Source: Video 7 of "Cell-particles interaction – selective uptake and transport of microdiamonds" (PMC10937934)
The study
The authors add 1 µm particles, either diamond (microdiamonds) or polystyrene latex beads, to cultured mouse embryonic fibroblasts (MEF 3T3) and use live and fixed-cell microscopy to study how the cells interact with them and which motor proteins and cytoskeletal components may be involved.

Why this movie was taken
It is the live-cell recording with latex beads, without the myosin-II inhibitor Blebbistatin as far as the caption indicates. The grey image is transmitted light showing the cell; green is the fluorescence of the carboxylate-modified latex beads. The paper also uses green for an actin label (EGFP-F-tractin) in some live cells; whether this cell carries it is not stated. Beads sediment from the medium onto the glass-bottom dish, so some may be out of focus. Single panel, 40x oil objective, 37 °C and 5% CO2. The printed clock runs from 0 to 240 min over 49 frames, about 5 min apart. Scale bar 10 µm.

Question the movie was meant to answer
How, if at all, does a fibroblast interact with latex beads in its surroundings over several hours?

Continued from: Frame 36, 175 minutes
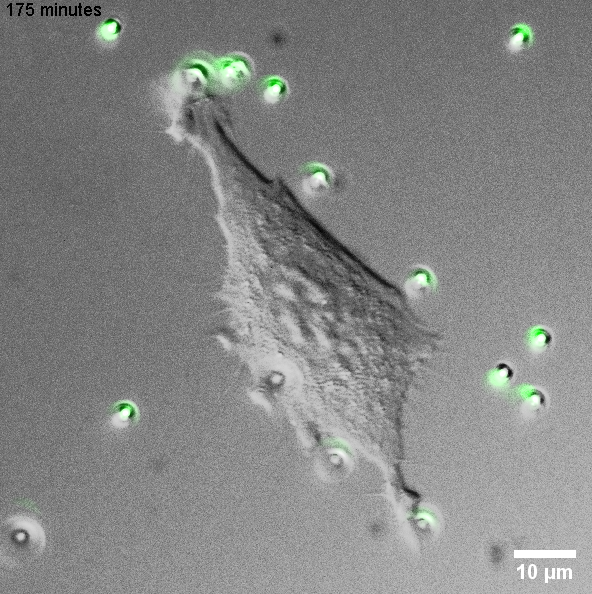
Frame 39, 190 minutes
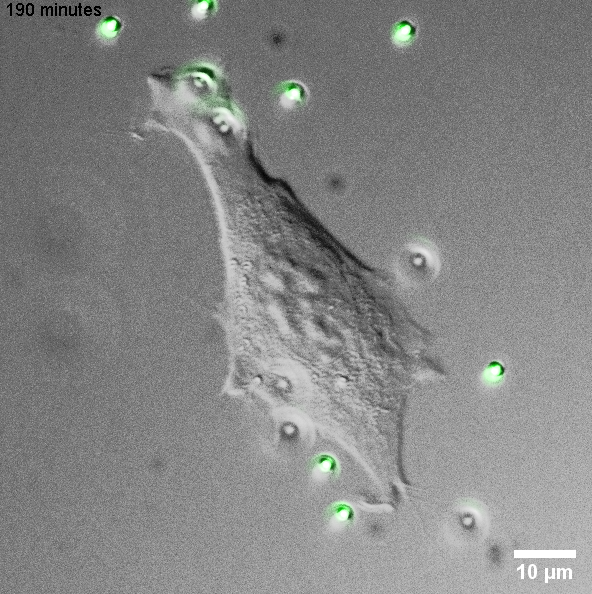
The fibroblast is spreading the end of its long process while pulling in the opposite end, so its polarity may be switching. The process end, a slender rod 10 minutes earlier, is already flared to about 8 µm at 180 minutes and becomes a ruffled fan about 15 µm across, probably through renewed actin polymerisation; my reading of it as a trailing tail now looks doubtful. The nucleus shifts 2–3 µm toward this end between 175 and 190 minutes. The broad-end arm withdraws about 8 µm by 180 minutes, then nearly stops, consistent with rapid release under contractile tension.

Beads clustered beyond the process tip at 180 minutes lie over the membrane by 185. The inner pair then shifts about 4 µm farther toward the cell body and dims while a nearby bead on the glass stays bright. Surface capture with rearward actin flow is plausible, though membrane spreading beneath them or drift could contribute.

The bead beside the arm slides sideways instead of following its withdrawal, so firm holding there is unlikely. The margin bead slips outside and sharpens, while the one near the concave flank's corner stays over the cell, now for 45 minutes. Uptake is not shown.

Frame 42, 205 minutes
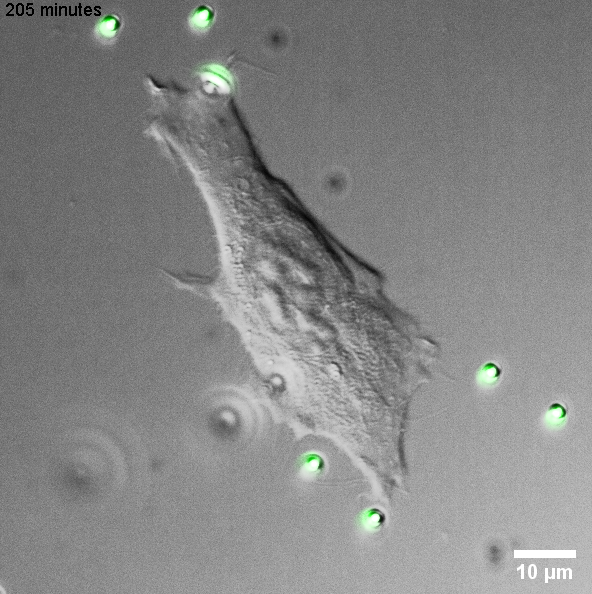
The fibroblast holds its widened process end but does not push it forward, so the polarity switch I suggested is unconfirmed, although the nucleus shifts about another 2 µm toward this end. Spikes sprout from the new fan by 200 minutes, probably bundled actin, then partly give way to an indented margin and a fine lateral fibre. Protrusion also starts on the concave flank beside the nucleus, where an arm about 9 µm long appears between 200 and 205 minutes. Farther along this flank, its corner with the broad end draws in about 5 µm, probably under actomyosin tension.

The inner pair of beads is gone from the process by 195 minutes, leaving at most one at its edge and none there by 200, so the surface capture I favoured was not stable. The outer bead shifts about 3 µm inward, then 2 µm back to the rim, against steady rearward flow.

The bead near the receding corner stays within about 3 µm over the cell, as it has since 145 minutes. Over an hour a free bead would have wandered off, so it is probably held by the membrane. Another bead near it leaves the margin by 205 minutes. Uptake is not shown.

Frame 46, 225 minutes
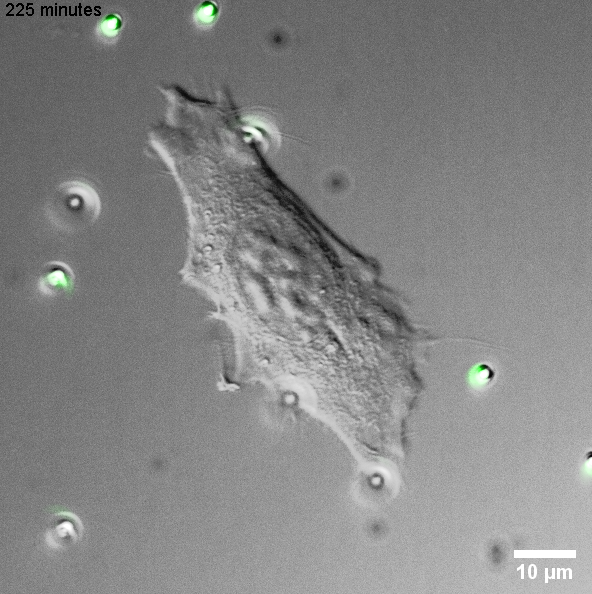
The fibroblast is drawing in lengthwise while spreading sideways. The broad end withdraws about 6 µm and the process end 2–3 µm. The concave flank between them bows out by about 5 µm, fastest in the first 10 minutes, as the new arm shrinks into a corner. Contraction along the long axis with actin-driven filling between adhesions would explain this. The nucleus shifts about 3 µm more toward the process end and the bowing flank. Farther down that flank, a curled flap rises by 220 minutes, and opposite it a spike thins to a fibre about 13 µm long. Round vesicles near the bowed flank look larger; they could be macropinosomes formed by ruffling, but none shows bead fluorescence.

The bead at the process rim crosses the tip, doubles back about 10 µm, slips outside the edge, then moves about 5 µm toward the cell body, so steady rearward flow is unlikely. The bead near the concave flank's corner shifts 7–8 µm outward by 210 minutes or is replaced, weakening my case for stable attachment. At 215 a bead is back within about 4 µm of the old site and moves about 1 µm per frame to 225, so a loose tether remains possible. Uptake is not shown.

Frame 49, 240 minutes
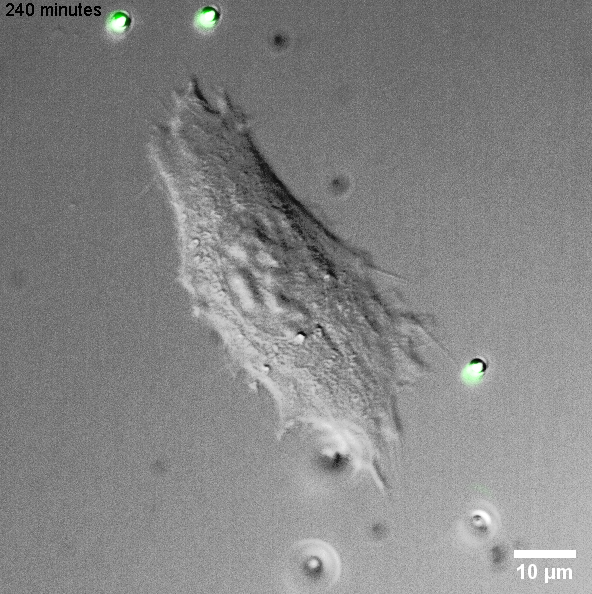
The fibroblast is spreading again at its broad end, so the lengthwise contraction I described at 225 minutes was not sustained there. A curled ruffle rises beside this end by 235 minutes, and by 240 a flatter corner stands there, roughly 5 µm beyond the 225-minute margin, probably as new actin-filled membrane settles and adheres. The flank beside the nucleus smooths outward by about 2–3 µm, and spikes fringe the process end and the opposite flank. The nucleus has moved about 2 µm more toward the process end and the concave flank.

Bead contacts remain unstable. The process-end bead sits at the edge until 230 minutes, then is gone. At the broad end, one bead shifts about 5 µm inward by 230 and pauses. The bead by the concave flank's corner holds to 230, then slides along the margin in two steps of about 5 and 8 µm if it is the same one, its hold there broken. By 240 only one blurred bead remains at this end, in a margin notch, and its identity is uncertain. A sharp refractile body near the nucleus lacks bead fluorescence, so a vesicle is likelier.

Over four hours, this cell touched beads repeatedly and probably held a few loosely, one over its surface for about an hour, but showed no sustained rearward transport or clear uptake.

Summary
A fibroblast keeps its shape through competition: actin polymerisation pushes the edge out, adhesions hold it, and actomyosin tension pulls it back. That machinery is known from other work; this movie shows only its effects on the edge. From 0 to about 75 minutes the long process repeatedly withdraws and re-extends by 3–5 µm, while fins, ruffles and spikes form and collapse elsewhere. The broad end pulls back about 8 µm around 115–125 minutes, and its arms extend 10–13 µm, then retract, between 120 and 180 minutes. From about 175 minutes the process end flares, reaching about 15 µm across by 190, and stays broad. The cell has become a wider, blunter spindle but has travelled little.

Beads appear from 10 minutes, are numerous by 50 and touch the cell repeatedly. Many come and go, but a few stay near the broad end's margin or the process for an hour or more, shifting about 2–3 µm every 5 minutes. Few remain nearby at 240 minutes.

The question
The movie answers this partly. The fibroblast holds some beads loosely but does not visibly process them. The best case for surface capture is a bead at the corner between the concave flank and the broad end: it steps inward by 145 minutes, stays over the cell within about 3 µm until 205, makes one excursion or is replaced, then leaves the site after 230. Beads on the widened process at 185–190 minutes also move inward, but are gone by 195–200. Contacts at the process tip (75–140 minutes) end without engulfment. I see no sustained rearward transport or clear uptake. Polylysine-coated beads bound to 3T3 lamellipodia ride rearward at about 2.8 µm/min (PMC5299216), so at this frame rate a firmly coupled bead could cross from edge to cell body within a few frames. In a companion movie from this study, a protrusion draws a microdiamond about 16 µm inward in about 15 minutes and keeps it, while a latex bead beside it stays outside. Five-minute intervals leave bead identities uncertain, and one focal plane without a membrane label cannot separate beads above, on or inside the cell. One cell cannot implicate or exclude myosin II.

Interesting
First, the nucleus stays within a few micrometres until about 175 minutes, then moves steadily, about 10 µm toward the process end and the concave flank by 240, although both cell ends move much less. The shift starts as the process end flares, so the cell could be reversing polarity. I am fairly sure of the shift, less of its meaning. Labelling nucleus and centrosome and filming longer would test it, with LINC-complex disruption probing cytoskeletal coupling.

Second, the process tip cycles between withdrawal and extension early on, then nearly stops for over an hour. Adhesion strengthening might stabilise it. The reversals are clear; the cause is a guess. Imaging paxillin and myosin light chain at 10-second intervals, with and without Blebbistatin, would help.

Third, the lingering beads are neither free nor stuck. Beads fixed on the glass typically shift by less than 1 µm per frame, whereas diffusion should usually carry a free 1 µm bead ten micrometres or more; those by the cell margin shift about 2–3 µm, sideways and outward as well as inward. A flexible tether, such as a few weak membrane bonds, a retraction fibre or a soft cell coat, would explain this. I am moderately confident of the confinement, not of its cause. Fast three-dimensional tracking with an actin label, cell-free controls, and beads coated with fibronectin or passivated would separate these possibilities.

